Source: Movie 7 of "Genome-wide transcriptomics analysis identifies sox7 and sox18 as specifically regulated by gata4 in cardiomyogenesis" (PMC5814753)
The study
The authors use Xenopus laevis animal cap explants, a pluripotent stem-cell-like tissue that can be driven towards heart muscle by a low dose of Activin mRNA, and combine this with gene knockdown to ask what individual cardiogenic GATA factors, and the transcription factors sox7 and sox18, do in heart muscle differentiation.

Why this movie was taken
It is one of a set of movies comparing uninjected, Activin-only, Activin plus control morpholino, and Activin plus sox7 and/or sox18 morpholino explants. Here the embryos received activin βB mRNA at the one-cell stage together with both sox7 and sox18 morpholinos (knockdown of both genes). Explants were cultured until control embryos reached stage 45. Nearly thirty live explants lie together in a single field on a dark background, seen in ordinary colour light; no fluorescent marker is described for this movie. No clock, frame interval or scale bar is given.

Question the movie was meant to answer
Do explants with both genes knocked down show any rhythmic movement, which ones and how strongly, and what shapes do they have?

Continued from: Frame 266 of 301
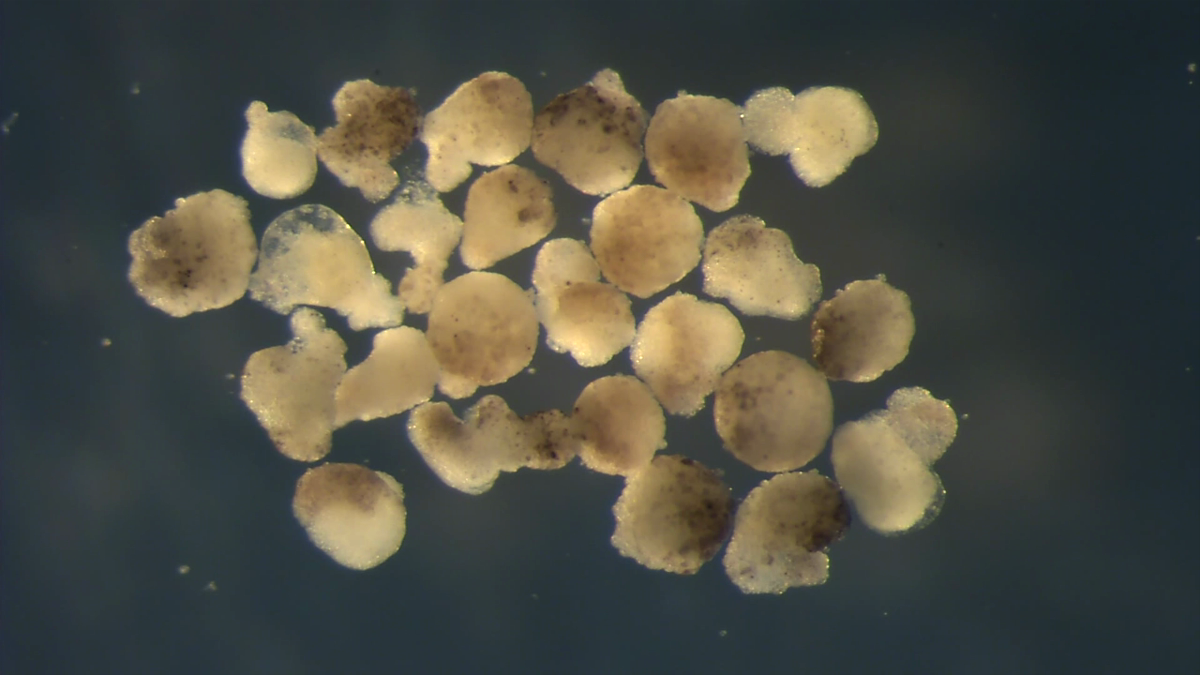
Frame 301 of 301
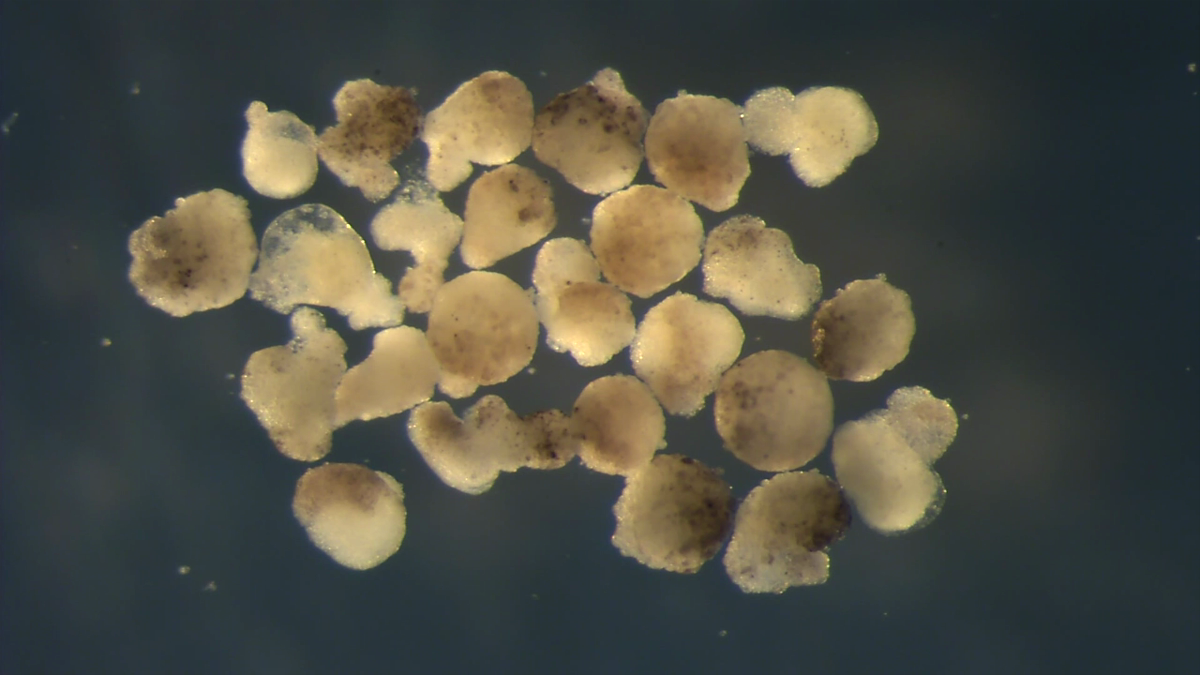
The explants end with one feeble beater among many quiet tissues. The pocket of the notched, elongated explant relaxes by about frame 276, and its flank and free end start to move again in the last few frames, about 37 frames after the pocket twitch peaked. It has therefore pulsed every 37 frames or so through the whole movie, moving by only a fraction of a percent of its length apart from the two stronger pocket twitches. No other explant beats convincingly, though the large knobbed explant's slow outline shifts, about 120 frames apart, could be a second and fainter case.

With both Sox7 and Sox18 reduced, Activin-treated tissue has survived and taken varied forms, from near-spheres to lobed, necked and vesicle-bearing explants. Those forms need not all reflect mesoderm, since uneven healing of the cut edges or fluid accumulation could produce some of them.

The simplest reading is that contractile muscle, probably cardiac, is greatly reduced but not abolished. The remnant could reflect incomplete knockdown or a route into heart muscle that does not need these factors. Fainter or buried beating remains possible elsewhere, and cardiac markers would be needed to show whether the quiet explants failed at commitment or at a later step.

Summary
Activin βB redirects animal cap cells from epidermis to mesendoderm, and in other work a low dose lets some become spontaneously beating heart muscle. Here Sox7 and Sox18, which earlier Xenopus work places upstream of cardiogenesis, were both knocked down. By the stage 45 equivalent the explants had survived as spheres, lobed or necked bodies and vesicle-bearing tissues, and they kept these forms from frame 1 to 301.

One explant beats, very weakly. The elongated, notched explant whose pigmented end abuts a small brown sphere moves its flank and free end near frames 5, 40, 79, 152, 190, 227 and 300, and a translucent pocket beside its notch twitches more strongly near frames 110 and 260, in the gaps of that series. The interval is about 37 frames throughout. The kymograph misses this explant.

Many explants also creep, by up to about 7 percent of a diameter, while the lone lower explant, a few others and most particles stay put. With no clock, real duration and speed are unknown.

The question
Rhythmic movement is clear in one explant and nearly absent elsewhere. Its flank moves by only about 0.3 pixel, roughly 0.2 percent of its length, and the pocket twitch is local. The large knobbed explant shifts its outline slowly about three times, some 120 frames apart, which may be a second faint case. Some explants are nearly spherical; others are teardrop-shaped, lobed, stalked or vesicle-bearing.

The companion movies show what stronger beating looks like. In the Activin-only, control-morpholino and single-morpholino movies, the strongest explants beat at intervals of about 30 to 90 frames, and the local brightness change is about 3 to 6 times larger than the largest here. The beating here is therefore much weaker and rarer than in any of them, though with a similar rhythm. This fits a strong joint effect of losing both factors, but each condition is a single movie. Whether the quiet explants contain cardiac cells needs cardiac markers.

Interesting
First, a regular beat survives in one explant, with its pocket twitching in place of about every fourth pulse. Incomplete knockdown, or a route to muscle that bypasses Sox7 and Sox18, could leave a small contractile patch, and poor conduction could make the pocket respond only sometimes. The rhythm is well supported; its cardiac identity and cause are guesses. Calcium imaging followed by *tnni3* staining of the same explant, and a higher morpholino dose with rescue, would test them.

Second, many explants creep in a broadly similar direction while others stay still. A weak current or settling could move the loose ones. Cilia are possible, and uninjected explants in the companion movie wander and rotate far more, probably driven by ciliated epidermis, whereas the Activin-treated explants hardly move. The small creep suggests that Activin left little ciliated skin here, or that the explants stick to the dish. Tracer beads and acetylated tubulin staining would tell.

Third, several explants carry translucent, thin-walled vesicles, and shape varies widely despite shared treatment. The epithelium may pump and retain fluid; uneven Activin inheritance, different cut sizes or edge healing could vary the shapes. The variation is certain, its cause is not. Ouabain to block the sodium pump, and a co-injected lineage tracer with *myod* or *tnni3* staining in explants of recorded shape, could separate these.

